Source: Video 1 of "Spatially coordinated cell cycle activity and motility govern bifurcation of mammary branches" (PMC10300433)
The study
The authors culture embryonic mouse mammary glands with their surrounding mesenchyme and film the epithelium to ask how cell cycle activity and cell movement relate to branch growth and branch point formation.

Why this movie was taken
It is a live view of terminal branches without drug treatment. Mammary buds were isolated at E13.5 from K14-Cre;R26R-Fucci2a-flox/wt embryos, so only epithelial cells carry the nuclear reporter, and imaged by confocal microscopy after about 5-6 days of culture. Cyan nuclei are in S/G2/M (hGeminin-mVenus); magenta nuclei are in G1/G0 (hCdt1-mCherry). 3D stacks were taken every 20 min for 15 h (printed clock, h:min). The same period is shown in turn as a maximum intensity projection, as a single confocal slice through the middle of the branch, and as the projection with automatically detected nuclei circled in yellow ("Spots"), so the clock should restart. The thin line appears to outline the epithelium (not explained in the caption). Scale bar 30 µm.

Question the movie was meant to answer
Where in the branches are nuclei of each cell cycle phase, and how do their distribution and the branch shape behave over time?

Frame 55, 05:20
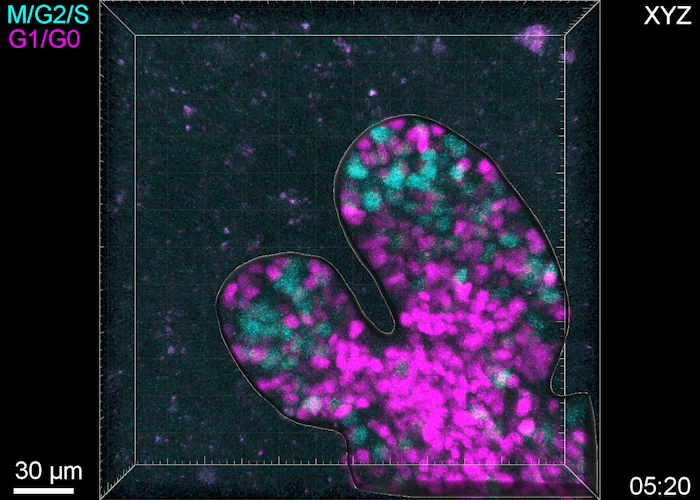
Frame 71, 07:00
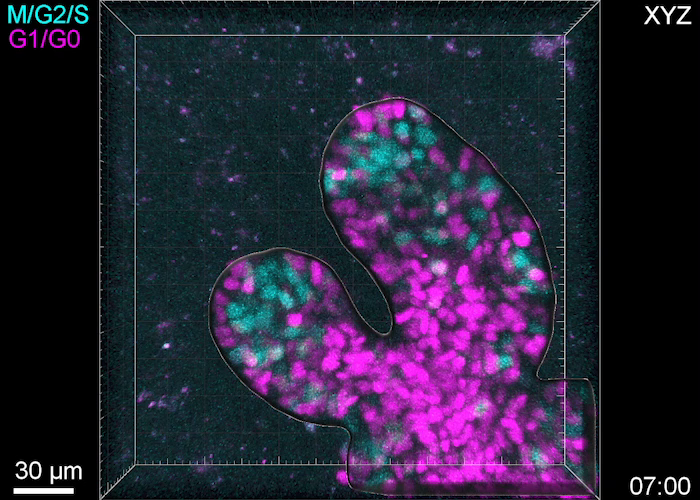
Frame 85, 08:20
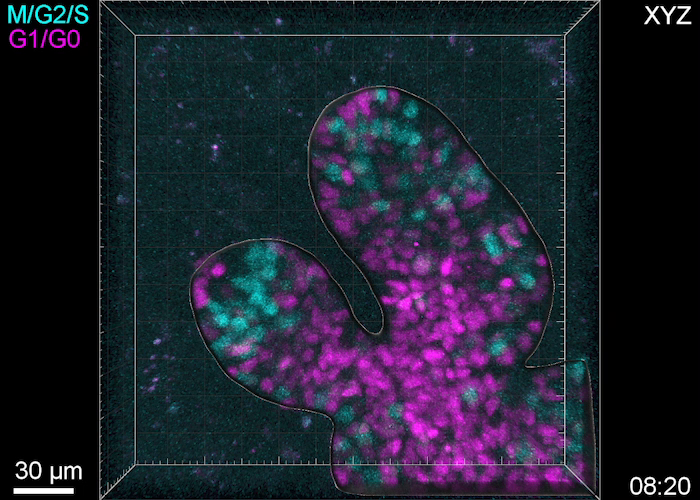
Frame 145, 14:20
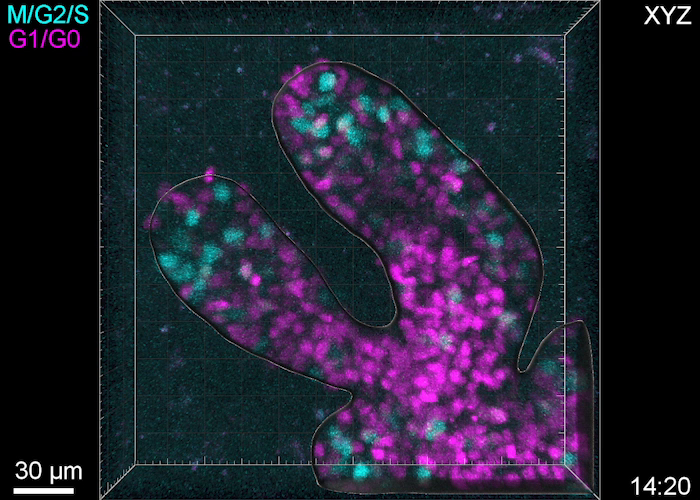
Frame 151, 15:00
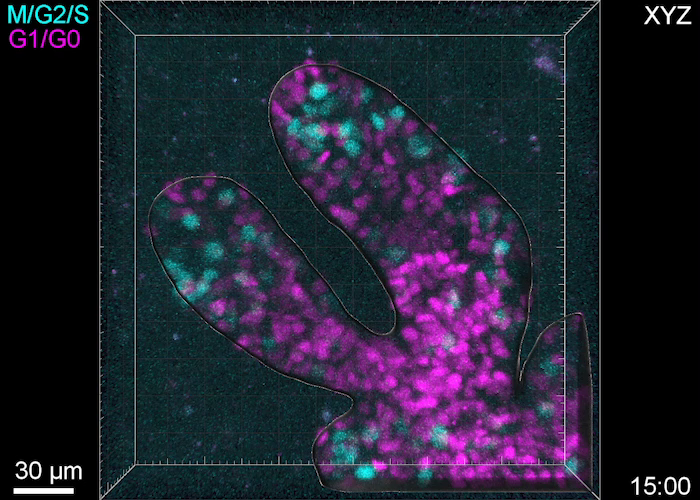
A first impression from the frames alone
The pace of the smaller tip does not follow its momentary pool of cycling cells. Seen: the tip slows between 05:20 and 07:00 while its Geminin-positive area grows by more than a third. It then keeps advancing after 12:20 while that area falls by 40-50%. All three renderings show both changes, and the remaining nuclei keep their brightness. Inference: advance may be driven mainly by movement, or growth may follow cycling after a delay of hours. Part of the slowing is late redrawing of the outline, and this is one branch.

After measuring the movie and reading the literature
One branch tip briefly slows as cycling rises
In one of two filmed mammary branch tips, growth slowed for about 100 minutes while more cells were preparing to divide and later continued as that pool halved, but over the full 15 hours speed and pool rose together weakly, so this movie does not show that they are independent.

What failed or could not be done comes first. The claim that pace does not follow the cycling pool needs a time-resolved comparison across many tips, with 3D counts and mitoses. Only projected or sliced pixels of two tips could be compared here, plus one tip in Video 2. In all five main-movie series speed and pool correlate positively at zero lag (0.38-0.67), once nominally significantly and in the direction against the claim (nuclei front, p = 0.029, uncorrected). Video 2 also gives +0.60, inside its null.

What is seen is narrower: two mismatched windows in one of two tips. From 05:20 to 07:00 the smaller tip slowed to 2-3 um/h by outline, leading nuclei and optical flow, against 7-11 before and 5-8 after, while its neighbour kept 7.8. It is the second slowest of 41 windows by leading nuclei but only sixth of 40 by flow. The outline exaggerates it by a late redraw. Meanwhile Geminin-positive area rose 27-35%. From 12:00 the area fell by 48% in the projection and 66% in the slice, yet the tip advanced at 7.7 um/h until 14:40, above its 5.0 average. A brightness step at 08:20 affects both channels but neither window.

Cause is not tested by this movie. The source paper tests it: mitomycin cut divisions from 179 to 15, and four treated branches still elongated like four controls for 8 h with faster cells. Tip speed correlates with tip-cell speed over nine branches. The authors conclude that migration moves the tip. But their longer experiment shows elongation falling soon after treatment and ceasing completely by 16 h, so supply of new cells matters over longer times, and S/G2/M cells are slightly faster.

My reading is migration-driven advance with ordinary fluctuations beside a separate cycling wave (0.65). A 2-5 h delay (0.2) or a noisy zero-lag link (0.12) remain open. The upper tip speaks against a shared delay: its correlation at 4 h is negative. The late fall in the pool may partly be imaging or culture stress, since it occurs in both tips and the paper reports such a decline. Division of a cohort is inferred, not counted.

Nearest known work is the source paper itself. What remains new is one tip's time course, which illustrates a published conclusion without adding proof.

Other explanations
(1) Growth follows cycling after 2-5 h (0.2). For: tip-minus-base r about 0.74-0.75 for fraction and area (0.80 for spot number at 5 h) with the pool leading; mitomycin slows branches over many hours (Fig. 3G). Against: below the surrogate 95% limits (0.84-0.90); raw front speed shows no such lag; no loss of advance over 8 h (Fig. 7G).
(2) Speed follows the pool at zero lag, with noise (0.12). For: all five r positive, nuclei front p = 0.029, upper tip 0.63-0.67. Against: the two windows; detrended r about 0; Fig. 7. This is the first reader's refutation condition, and it is not excluded.
(3) Pool and speed are inversely related over about 2 h (0.03). Detrended r is -0.62 to -0.72 with speed leading by 2 h, but this was not tested against surrogates.
(4) Slowing is only outline redrawing or drift (0.05). Leading nuclei and flow slow too; the neighbouring tip does not.
(5) Late pool fall is partly imaging or culture stress, depth or display (0.25 as a contributor). For: the paper reports falling cycling with imaging (Fig. S2I); the upper tip pool also falls (1258 to 784 um2); the slice falls more than the MIP. Against: spot brightness is kept.
(6) Crowding or mitotic rounding slows the tip: not tested.

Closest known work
Nearest: PMC10300433 (source, opened). Same: elongation is migratory and continues for hours without division. Left as new: only the time course of pool and speed in this tip.
PMC10959526 (opened, passages): same group; proliferation and onset of branching are independent processes; not about tip speed.
Not opened, abstract openings only: PMC10112963, mammary cells slow at the bifurcation cleft; PMC8115695 and PMC10903482, back-and-forth or oscillatory motion in human mammary organoids; PMC8550756, opposite emphasis, elongation of aggregates in collagen needs local proliferation.

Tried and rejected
Stage drift as the cause of the slowing (real only for the last step). Pure outline artefact (partial only). TV-L1 flow gave no output; ILK flow used. A fixed threshold gave a false drop at 08:20; corrected with an estimated gain factor of 0.83. Lagged correlation: no small-tip lag above its surrogate limit; two-sided lag-0 test: 1 of 5 below 0.05, in the direction against decoupling. V5 Geminin readout failed (near zero where cyan nuclei are visible). Not run: mitosis counts, 3D counts, many tips.

